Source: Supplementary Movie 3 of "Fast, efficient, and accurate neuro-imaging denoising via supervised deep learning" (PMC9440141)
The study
The authors train a neural network on pairs of still images of C. elegans, one taken at low and one at high laser power, then apply it to calcium recordings made at low laser power, processing each frame on its own.

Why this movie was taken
It tests the method on a large field of view at low magnification (20x), where each cell covers only a few pixels. Two L4 hermaphrodites (strain OH16230) are held in a microfluidic device. Their neurons carry the calcium sensor GCaMP6s in the nucleus (green, brighter when calcium rises); the cells of interest are ventral cord motor neurons. Left panel, 'Noisy': the low laser power recording. Right panel, 'Deep Denoised': the network's output for the same frame. Each frame is a maximum projection of 40 planes 1 µm apart, 10 ms exposure. The label 't' runs from 1 to 629 without a unit; the time between frames is not stated. Scale bar 10.4 µm.

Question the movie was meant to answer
Which cells and which brightness changes over time can be seen in each panel, and do the two panels agree?

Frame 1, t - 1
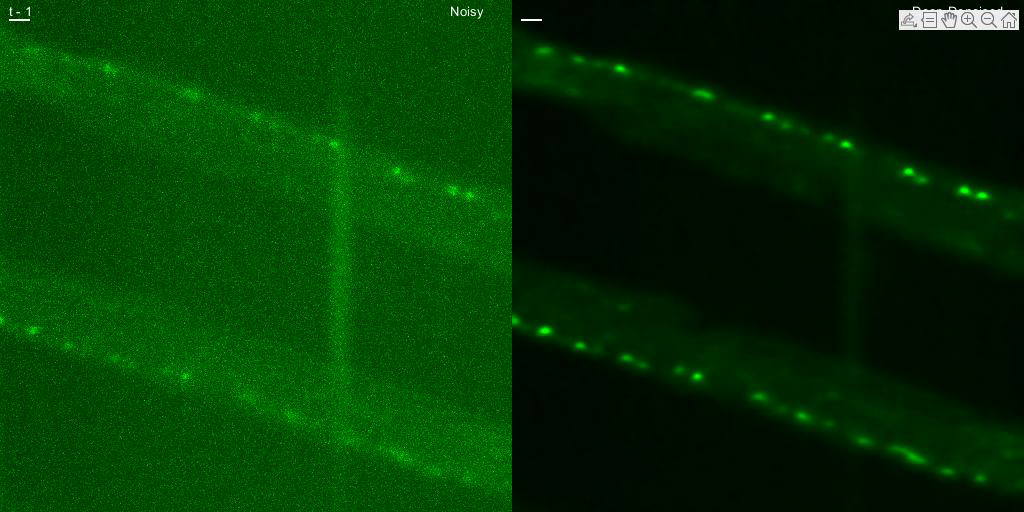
Two L4 worms lie side by side, and the ventral nerve cord of each appears as a row of motor neuron nuclei along one body edge, the edge facing away from the other worm. In *C. elegans*, this cord contains cholinergic neurons that contract body-wall muscle (broadly, A-type for backward and B-type for forward movement) and GABAergic D-type neurons that relax the opposite side. Premotor interneurons set which group is active. When a neuron depolarises, calcium enters through voltage-gated channels and spreads into the nucleus, where GCaMP6s brightens. Nuclear signal therefore follows activity with some smoothing, but keeps neighbouring cells separate. The recording asks whether these changes survive low light and denoising.

Nuclei already differ in brightness, but one frame cannot separate calcium level from sensor expression or depth. The brightest nuclei appear in both panels at matching places. Dimmer ones barely rise above noise in the raw panel, yet are distinct in the denoised one, so their signals need checking against the raw data. Some close neighbours merge into elongated spots. The faint haze filling each body is probably gut autofluorescence and out-of-focus light; the band crossing both worms continues between them, so it is not tissue. Head and tail cannot be assigned.

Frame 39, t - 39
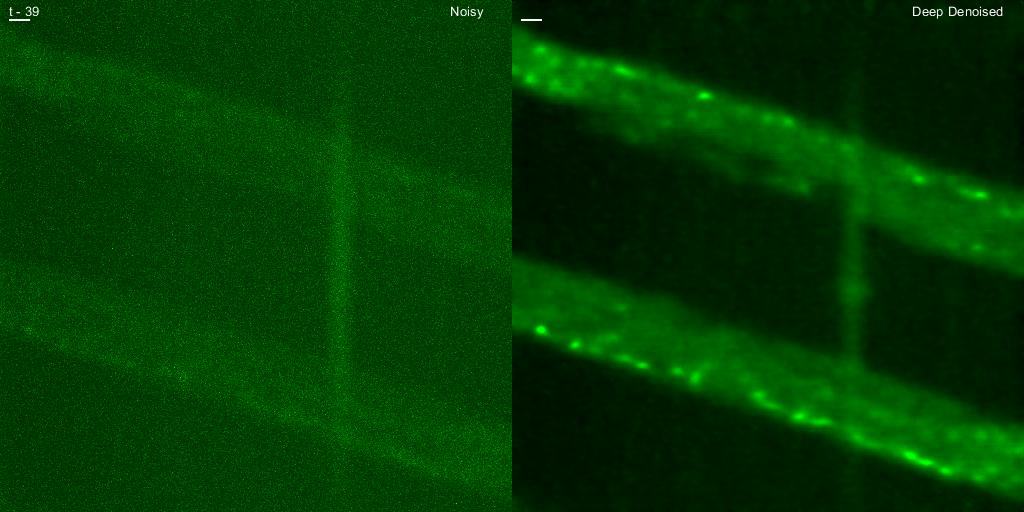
The upper worm's active motor neurons lose most of their calcium signal over this interval. Measured against the non-tissue band in the raw panel, the close pair well past the band, the second nucleus past the band and the nucleus beside it fall by about four fifths. The first nucleus past the band stays dim throughout, so one set of cells is switching down rather than the whole cord fading.

The lower worm's motor neurons fade too, but not steadily: after an early drop several nuclei along the cord brighten again around t - 25, then fade by t - 39. Bleaching would not allow that rebound, and body haze falls by less than a tenth, so bleaching is probably a small part. A shared early fall could be calcium settling after a response to the onset of blue light, which *C. elegans* is known to sense, but that is a guess.

The brighter bodies in the denoised panel do not show rising calcium: the non-tissue band brightens too, so display rescaling is likely. The specks inside the bodies are hidden in any single raw frame but emerge when raw frames are averaged, so they are real structures, probably gut granules or other deep cells, and not cord neurons. Both cords barely move.

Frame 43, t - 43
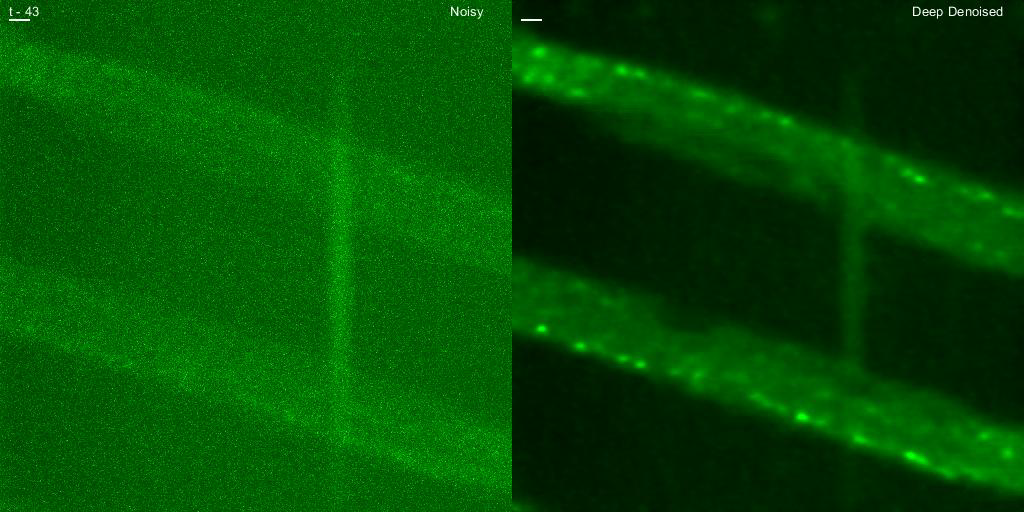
Motor neuron calcium stays low in both cords, with no change that can be trusted across so few frames. In the denoised panel an isolated nucleus midway along the upper cord looks weaker after t - 41, one just past the band looks stronger, and in the lower worm a nucleus short of the band stands out. In the raw panel these cells differ between t - 39 and t - 43 by no more than a nucleus normally varies from frame to frame, so network flicker on a noisy input explains the apparent opposite changes as well as calcium does. The system is probably resting in the low state it reached by t - 39: the upper cord's formerly bright cells stay dim, and the cells that were dark remain dark.

The overall brightening of the raw panel is not calcium, because empty space brightens too. At t - 41 one isolated bright pixel turns the raw panel almost black and leaves a dark spot and raised background in the denoised one, so each frame is probably scaled separately. Brightness must therefore be judged against the non-tissue band or the surrounding body, and by that measure the fading before this interval was real.

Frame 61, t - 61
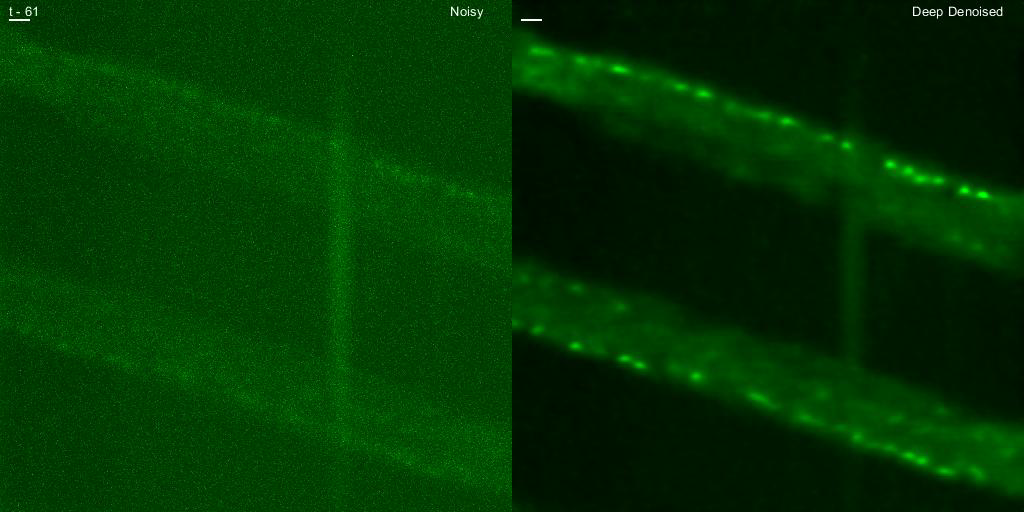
Motor neurons in the upper worm's cord become more active in two steps, with GCaMP6s reporting a calcium rise in specific cells. The close pair well past the band, the second nucleus past the band and a nucleus beside it brighten together from about t - 47 and stay bright; these are the same cells that faded earlier. At t - 61 the first nucleus past the band and two just beyond the second light up among them, making a nearly continuous row. The raw panel shows both steps, so they are unlikely to be network inventions.

The lower worm's motor neurons show a smaller, shorter rise: the midway nucleus and others along the cord gain signal from about t - 51, with raw support, and have partly fallen back by t - 61. The two worms start within a few frames of each other, so a shared cue cannot be excluded for this first step, although only the upper worm goes on to the second.

Abrupt recruitment of a different group would fit a change in premotor command drive; in immobilised worms spontaneous motor activity continues (PMC6173582). Here that is a guess without cell identities. Because signal returned in both worms, bleaching is a poor main explanation for the earlier fading.

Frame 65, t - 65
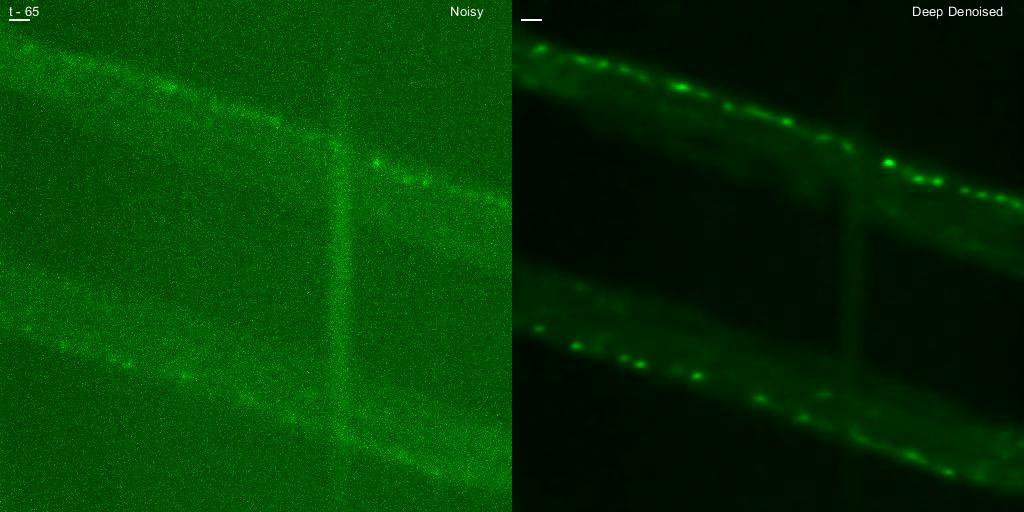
Motor neurons in the upper worm's cord change which members are active, rather than all rising or falling together. By t - 65 the first nucleus past the band and two just beyond the second have reached high GCaMP6s signal, within about four frames of first appearing. The close pair, the second nucleus and, farther back, one of two adjacent nuclei are falling while its neighbour brightens. The outgoing cells fall more slowly: in the raw panel the pair still keeps more than half its signal at t - 65. The raw panel blanks at t - 63 but shows the gains and the partial loss at t - 65, so a calcium change is more likely than network flicker. Fast entry and slow exit would fit calcium lingering in nuclei after their drive stops.

Because A- and B-type neurons are interspersed along the cord, such swapping would fit a change in command drive between backward and forward states, but that remains a guess without identities.

The lower worm's motor neurons regain signal in the same nuclei that rose around t - 55, now with clearer raw counterparts, so they are probably pulsing. The fainter bodies, body specks and background reflect display scaling by the bright upper cord.

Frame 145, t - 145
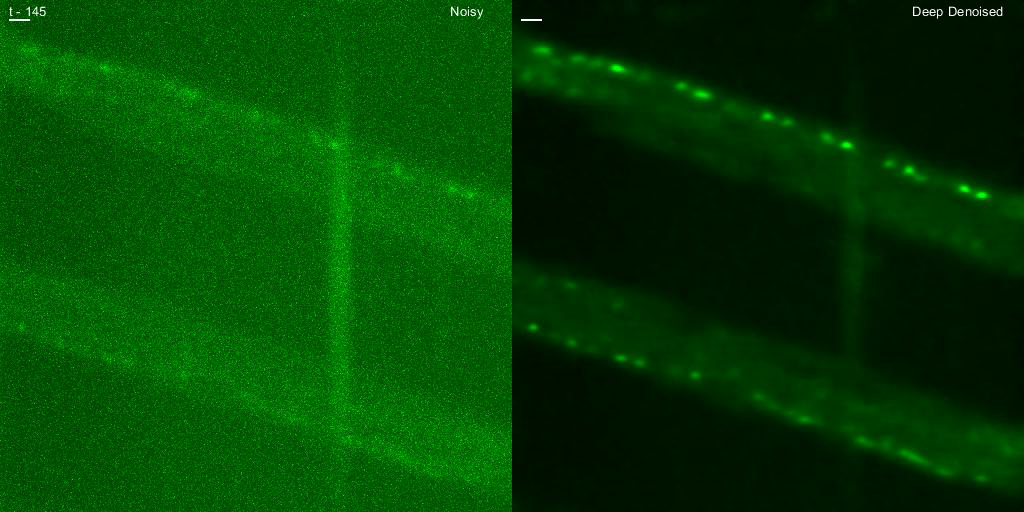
The upper worm's motor neurons hold one activity pattern for most of this interval, then switch abruptly to another that repeats an earlier one. Through t - 139 the first nucleus past the band stays prominent, with two more just beyond the second. By t - 145 these three have dimmed, the second nucleus among them has brightened, and the close pair well past the band and the nucleus beside the band have regained GCaMP6s signal. Farther back, neighbouring nuclei also trade prominence. The raw panel shows the main gains, and body texture does not shift across the switch, so neither network invention nor movement explains the swap. The return of the pair, second nucleus and band-side nucleus together strengthens the idea of two alternating sets, probably reflecting premotor command states, although which is forward or backward is unknown.

The lower worm's motor neurons pulse instead of switching. Nuclei along the whole cord rise together around t - 93 to t - 101, fall to a low by about t - 120, rise again from about t - 129 to t - 141 and are falling by t - 145. The raw panel shows each rise in the same cells. These pulses occur while the upper worm holds steady, so a shared stimulus is unlikely to drive them. Local drive or premotor input could produce them.

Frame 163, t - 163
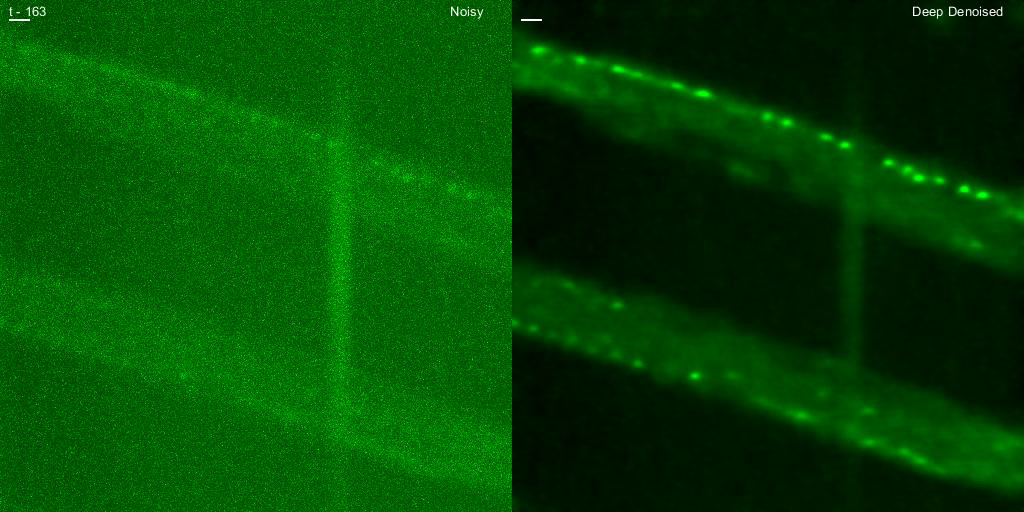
The upper worm's motor neurons hold the state they entered by t - 145, then begin to leave it abruptly. Through t - 161, the close pair and the second nucleus past the band stay dominant. By t - 163 they have lost that lead: the first nucleus past the band and two beyond the second have gained GCaMP6s signal relative to them, giving a nearly even row, faintly matched in the raw panel. The body haze brightens in the denoised panel at the same step, so part of this evenness is display rescaling as the strongest nuclei dim.

A similar row appeared at t - 61, just before the first swap. It may therefore mark a crossover, with one set's calcium falling as the other's rises, rather than the separate recruitment step suggested earlier. A change in premotor drive remains a guess.

The lower worm's motor neurons fall out of their last pulse. Nuclei all along the cord lose signal from t - 145, and by about t - 157 to t - 161 the raw panel shows them at the lowest level yet. A midway nucleus looks more prominent again at t - 163, but only by about as much as single frames vary, so it does not show renewed activity.

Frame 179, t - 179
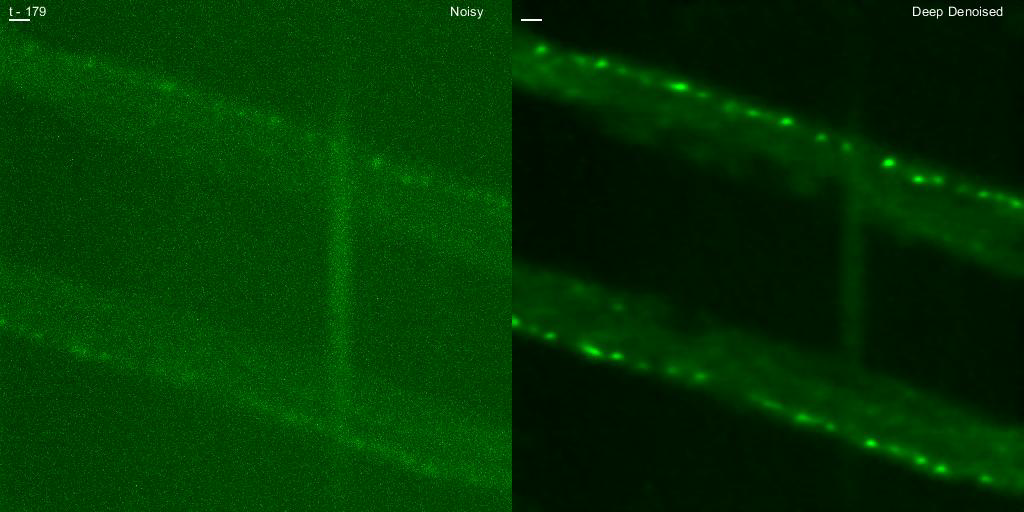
The upper worm's motor neurons complete the switch begun at t - 163 and settle into the pattern held before t - 145. By t - 171 the first nucleus past the band and two beyond the second are dominant, while the close pair and band-side nucleus have dimmed. Farther back, neighbouring nuclei trade prominence too. The raw panel shows the main gains. The nearly even row was therefore transitional, supporting a crossover between two recurring sets, probably under changing premotor drive.

The lower worm's motor neurons fall almost silent from t - 165 through t - 177. At t - 179 several nuclei along the cord brighten together, on both sides of the band, matched in the raw panel and most clearly in two neighbours far back. Most of them are not the cells that pulsed earlier: they lie beside those cells, offset by different amounts and in both directions along the cord, so a sliding body would not produce this pattern. A second, previously quiet set of motor neurons is therefore switching on, in the largest calcium rise so far in this worm. The upper worm keeps its pattern, which favours an internally driven change over a shared stimulus. One frame cannot show whether the new state lasts.

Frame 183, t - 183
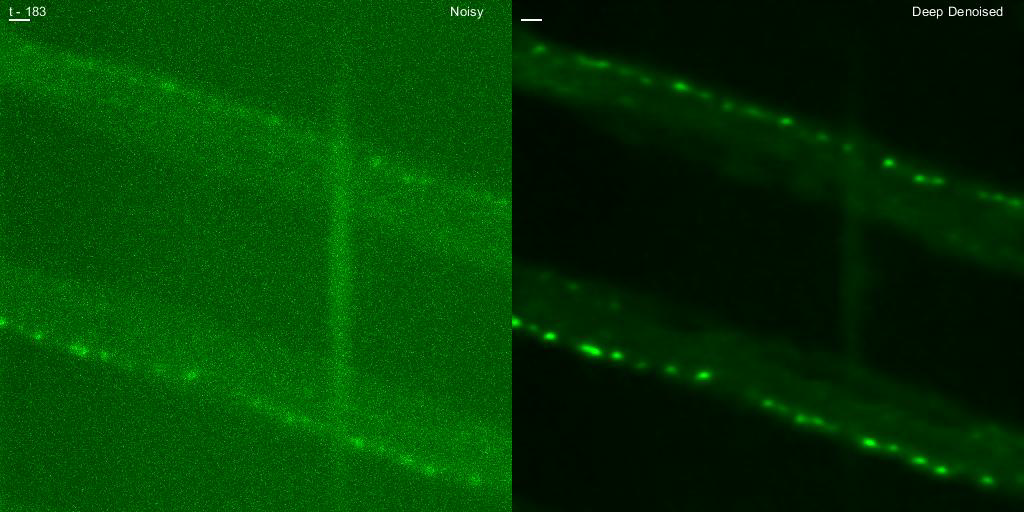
The lower worm's motor neurons sustain and strengthen the calcium rise that began at t - 179, so it was not a single-frame flicker. By t - 183 nuclei on both sides of the band stand out clearly in the raw panel, including a string far back along the cord, one midway toward the band and several past it. The rise is uneven: the midway nucleus gains most, while the group just short of the band does not keep pace. That would fit drive recruiting a subset of motor neurons, probably from premotor interneurons, but identities are unknown.

The upper worm largely keeps its pattern, with the first nucleus past the band still dominant. Its nuclei look weaker relative to the lower worm's, partly because the brighter cord now sets the display scale. The separate timing still favours internal drive in each animal.

At t - 181 a few extreme pixels black out the raw panel and leave ringed specks beside the upper cord in the denoised one; these are not neurons.

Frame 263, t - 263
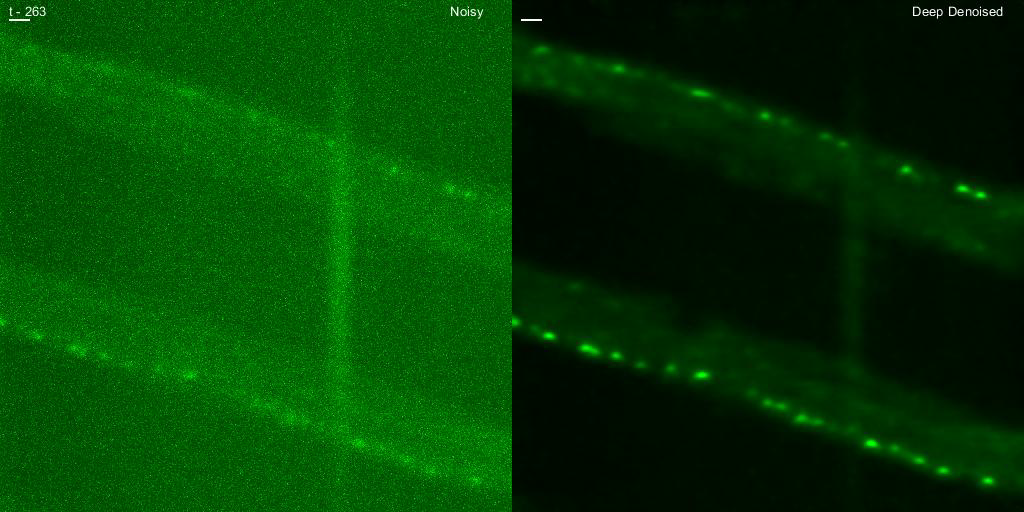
The upper worm's motor neurons repeat their alternation, and the lower worm's now show one of their own, so each cord has two recurring activity patterns. In the upper worm, the first nucleus past the band and the two beyond the second lead through about t - 245. At t - 249 both sets are lit together; by t - 263 the second nucleus, close pair and band-side nuclei dominate, with the main gains visible in the raw panel.

The lower worm's motor neurons hold the strong pattern entered at t - 179 until about t - 219. From t - 223 its strongest nuclei weaken while neighbours take the lead, including one just short of the band. These neighbours are the same cells that pulsed before t - 179, so the earlier weak activity and this new pattern are one set. Their rise is too small to be obvious in single raw frames but is clear when raw frames are pooled. The strong set returns at t - 249 to t - 251. The t - 179 rise was therefore entry into the second of two states, probably set by premotor drive.

The upper worm held steady during the lower worm's first departure, favouring internal drive, although the two cords then switch within a few frames of each other around t - 249.

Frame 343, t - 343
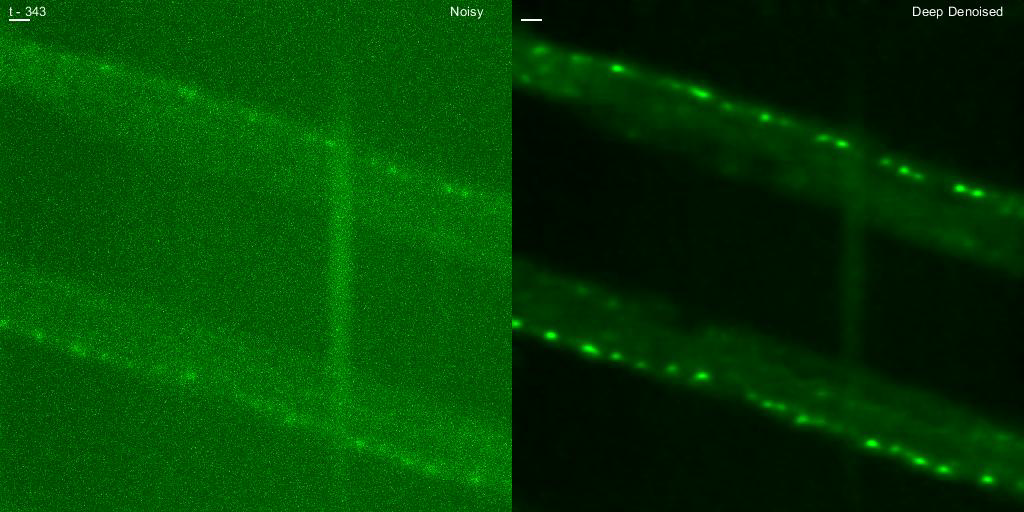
The upper worm's motor neurons complete another round trip between their two patterns, while the lower worm's make a shorter one of their own. In the upper cord both sets are lit at t - 277, again a crossover. By t - 289 the first nucleus past the band and two beyond the second lead, joined by nuclei beyond the close pair that are dim in the other state. This holds through t - 329, and by t - 343 the second nucleus, close pair and band-side nucleus are back, with the pair clear in the raw panel.

The lower cord dims by t - 289, shows its alternate pattern at t - 303 and t - 317, and reverts by t - 329. Raw support is weaker there, and some neighbours are too close to separate confidently.

Because the lower worm leaves and returns while the upper holds steady, the earlier near-coincidence was probably chance. Each animal's premotor circuit probably switches on its own schedule, although which state is forward or backward remains unknown.

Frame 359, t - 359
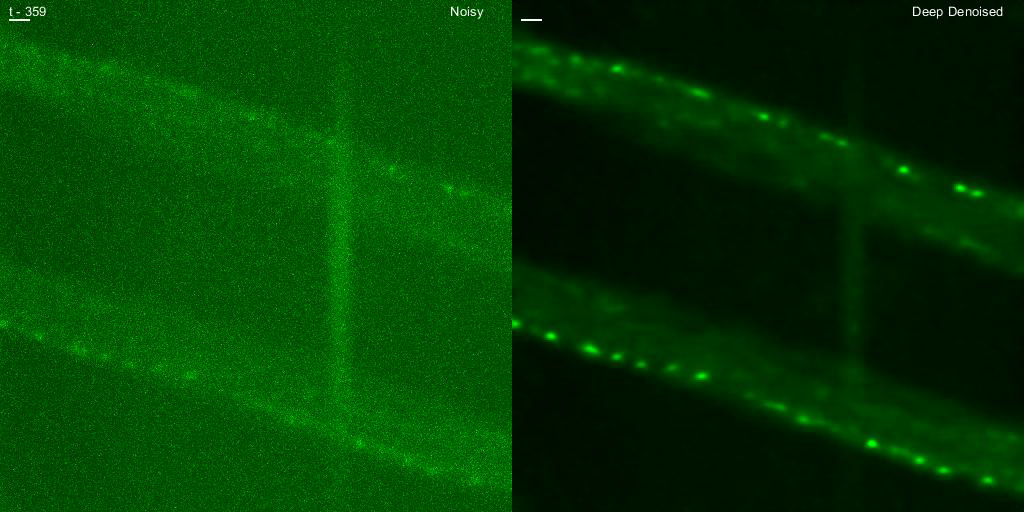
The upper worm's motor neurons stay in the state they had re-entered by t - 343, but activity narrows to fewer cells. The second nucleus past the band and the close pair keep strong GCaMP6s signal and remain visible in the raw panel. The first nucleus past the band and the one just beyond the second, both still faintly lit at t - 343, drop back by t - 349. These probably carried residual calcium from the crossover that cleared as the new state settled, although the one beyond the second flickers back. The band-side nucleus also loses prominence by t - 359, so set members need not follow their shared drive equally.

The lower worm largely keeps its pattern. At t - 359, nuclei between its far-back string and the midway nucleus stand out more as the group just short of the band dims. This does not match its earlier alternate pattern, and one frame cannot exclude flicker. The changes at t - 357 are again scaling around one extreme pixel, not calcium.

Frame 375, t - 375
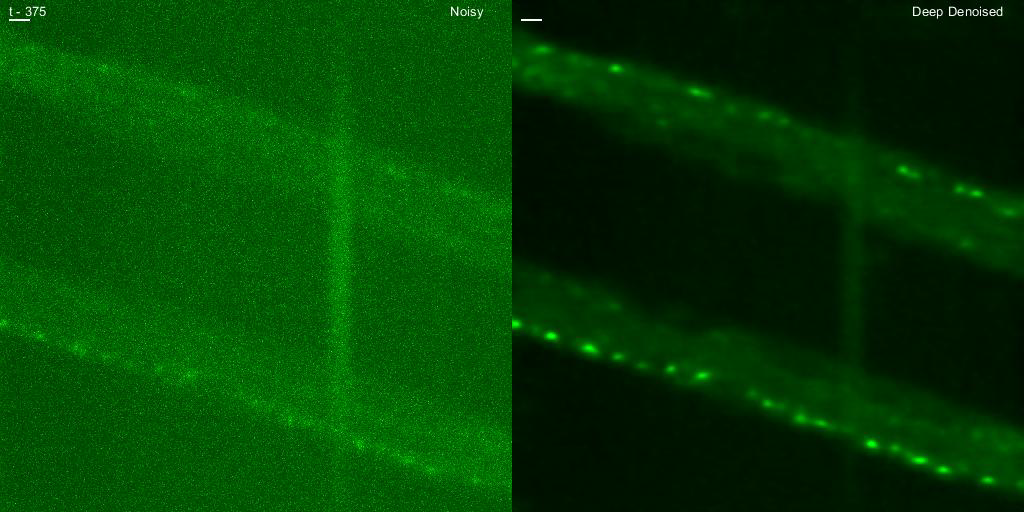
The upper worm's motor neurons stay in the state entered by t - 343, with no switch. The second nucleus past the band and the close pair remain the leading cells throughout, though their GCaMP6s signal declines gradually, as in earlier visits to a state. A slow fall of this kind would fit weakening drive, adaptation of the cells or some bleaching; the movie cannot separate these. At t - 375 the pair and second nucleus look weaker still, and a neighbour just beyond the second appears to rival it. The raw panel shows the pair's dip, but the first nucleus past the band and the other members of the opposite set stay dark there. A crossover would light both sets together, so this one-frame dip does not show the cord leaving its state. The band-side nuclei, already weak, nearly fade into the haze.

The lower worm's motor neurons hold their strong pattern with little change, and the raw panel shows no gain in the group just short of the band at t - 375. The contrast noted there at t - 359 did not persist, so it was probably flicker. Both cords holding different states side by side for this long shows that a state can persist without any visible change in the animal's position.

